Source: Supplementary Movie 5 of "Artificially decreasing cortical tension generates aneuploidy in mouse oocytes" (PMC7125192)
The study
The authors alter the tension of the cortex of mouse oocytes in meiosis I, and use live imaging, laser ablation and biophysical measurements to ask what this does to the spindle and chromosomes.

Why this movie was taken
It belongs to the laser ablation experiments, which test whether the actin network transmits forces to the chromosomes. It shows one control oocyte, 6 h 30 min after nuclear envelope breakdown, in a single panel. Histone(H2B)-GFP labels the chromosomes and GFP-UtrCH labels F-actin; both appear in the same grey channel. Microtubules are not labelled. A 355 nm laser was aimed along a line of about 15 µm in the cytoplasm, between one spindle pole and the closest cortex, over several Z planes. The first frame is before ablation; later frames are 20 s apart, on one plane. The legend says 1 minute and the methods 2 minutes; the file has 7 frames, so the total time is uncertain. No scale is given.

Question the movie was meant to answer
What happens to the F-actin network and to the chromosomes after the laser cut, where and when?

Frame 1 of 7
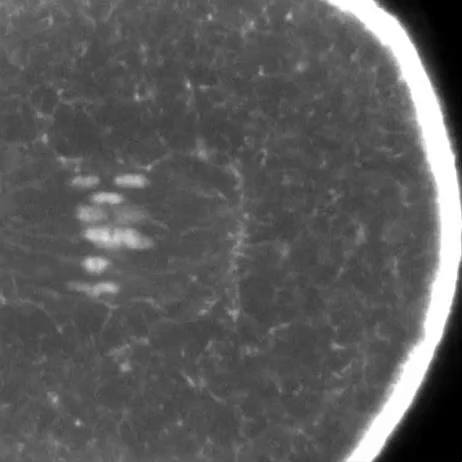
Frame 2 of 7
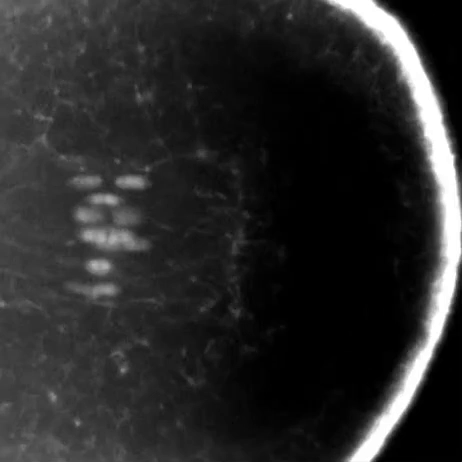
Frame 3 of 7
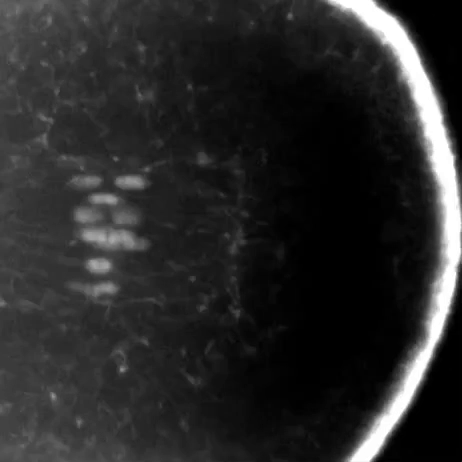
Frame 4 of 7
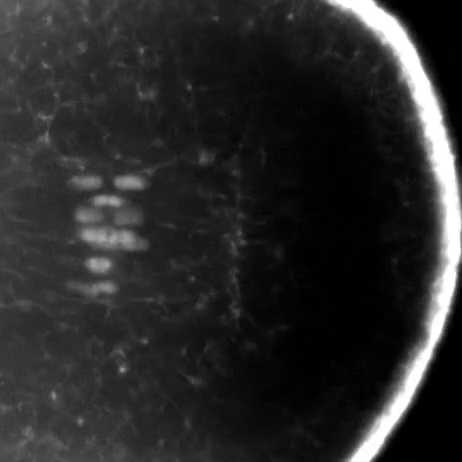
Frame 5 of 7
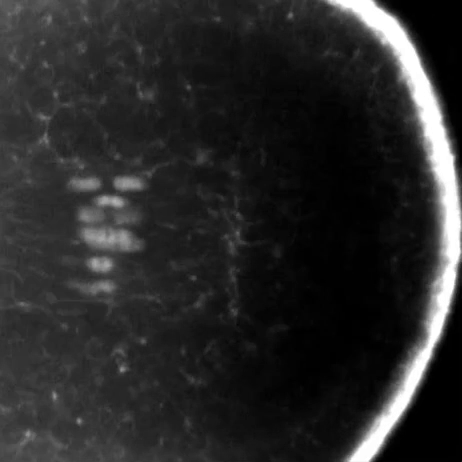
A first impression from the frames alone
The pole's actin creeps inward first and the bivalent band narrows later. Seen: no abrupt recoil occurs. The whole cap begins to shift toward the chromosomes around frame 5 and ends about 4% of the pole-to-equator distance closer. The bivalent band narrows by about 17%, mostly in frames 6-7, while mesh nodes away from the spindle stay put on average. Inference: a lag between pole and chromosomes would suit slow viscoelastic relaxation after a weak outward pull is lost, with microtubules buffering the change. However, far chromosome halves moving toward the cut side are not what a simple one-sided release predicts, so oscillation, tilt or focus change remain possible.

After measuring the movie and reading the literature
Laser-cut spindle drifts inward; no lag demonstrated
In one mouse egg cell, the actin cap at the near spindle pole creeps inward by about half a micrometre after a laser cut beside the spindle and the chromosome band narrows as the authors already reported, but the proposed delay between pole and chromosomes cannot be shown from this one recording.

In mouse meiosis I, cytoplasmic actin is thought to pull the spindle towards the cortex. The authors cut that actin between one pole and the cortex and reported that the chromosome plate narrows. The first reader saw the pole's actin cap move first and the chromosomes follow, and suggested slow relaxation.

What cannot be tested comes first: this is one oocyte in one plane, with one pre-cut frame and no uncut oocyte with labelled actin. Cause is therefore open.

The cap movement is real. Relative to the first post-cut frame it is inward by 0.2, 0.8, 2.5, 3.2 and 5.0 px in frames 3 to 7. By frame 5, 8 of 8 cap pieces are displaced inward, while ten mesh patches average about 1 px the other way. That is about 4% of the half-spindle, or about 0.6 um if the scale bar of Supplementary Fig. 4C applies. There is no recoil. The band narrows by 17%.

The lag is not demonstrated. Two of three separable near-side bivalent halves keep pace with the cap; the third moves the other way. The late step in band width comes largely from one far half, which jumps about 6 px between frames 5 and 6. Measured as spread, the band is behind the cap at frame 5 by an amount that depends on threshold, and has caught up by frame 6. From the pre-cut frame, the band has begun to narrow before the cap moves, although bleaching confounds that interval. Two single-blob bivalents do not narrow.

A one-sided release fits poorly. The spindle region shrinks 3.8% along its axis and 4.2% across it, while nearby mesh hardly strains; a control shrink was recovered correctly. That is what a plane slipping off the spindle's middle could give. Yet edges stay sharp, and the strain is uneven, with the middle of the half-spindle almost still, so neither simple defocus nor uniform contraction explains everything.

Narrowing appears in the one other control cut and not in one early cut or one short uncut movie. Uncut Movie 10 swings by a comparable amount, which weakens any claim from one oocyte.

The source plots the narrowing, and in peer review the far half-spindle; the near one could not be measured because of bleaching. Only the cap's position is left as new. The published '1 min' still looks like frame 7, nominally 2 minutes, so absolute timing is uncertain.

Verdict: cap movement confirmed in one oocyte, lag not supported, narrowing already published, cause undecided.

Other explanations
1. Slow viscoelastic relaxation, pole first. For: late onset; box width falls only in frames 6-7; spread is slightly behind the cap at frame 5 at higher thresholds. Against: 2 of 3 near halves keep pace with the cap; spread already changes between frames 1 and 2; the late box step is largely one far half (topL, about 6 px between frames 5 and 6). About 15%. 
2. Z drift or tilt as sole cause. For: both axes shrink about 4%. Against: chromosome edge sharpness unchanged, mesh features persist. No Z-stack, so not testable. About 25%. 
3. Ordinary metaphase movement unrelated to the cut. For: uncut Movie 10 swings, individual bivalent shifts. Against: 8 of 8 cap pieces move together; authors' uncut average is flat. No uncut F-actin oocyte, so not testable. About 20%. 
4. Stage drift. Mesh averages about 1 px in the opposite x direction. Under 3%. 
5. Bleaching or display artefact. It confounds widths between frames 1 and 2; it is unlikely for the cap shift over frames 2-7, tracked with local normalisation. Under 5%. 
6. Contraction of the actin cage. For: spindle-confined shrinkage. Against: non-uniform strain, one oocyte. About 10%.

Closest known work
PMC7125192 (opened): nearest known; same oocyte and effect, plate width and far hemi-spindle length measured. Left as new: only the position of the near-pole actin cap over time, in one oocyte. 
PMC8077531 (opened by keyword): F-actin cage, myosin-II pulling at the poles, myosin-X tested as link; no ablation in the passages returned. 
PMC4725770 (abstract only): F-actin mechanics in zygote spindle centring; different stage. 
PMC4728446 (abstract only): k-fibre cutting in mitotic cells; microtubules rather than actin are cut. 
Searches in checks returned no cytoplasmic actin cut with pole and chromosome timing in an oocyte.

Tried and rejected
Stage drift (mesh patches). Immediate recoil (none beyond about 1 px in the cap). Repeated frames (none). Cap mis-tracking (8 of 8 pieces agree by frame 5; imposed shrink recovered). cVCA segmentation in Movie 4 caught cytoplasm and scale bar; discarded. Left pole from S4C stills: one node by eye seemed to move inward; too weak to use. Cortex position is saturated and gave no reliable motion. My first wording, that the lag is ruled out and cap and chromosomes move as one unit, was too strong and is withdrawn: b3R moves outward and the lag depends on threshold.

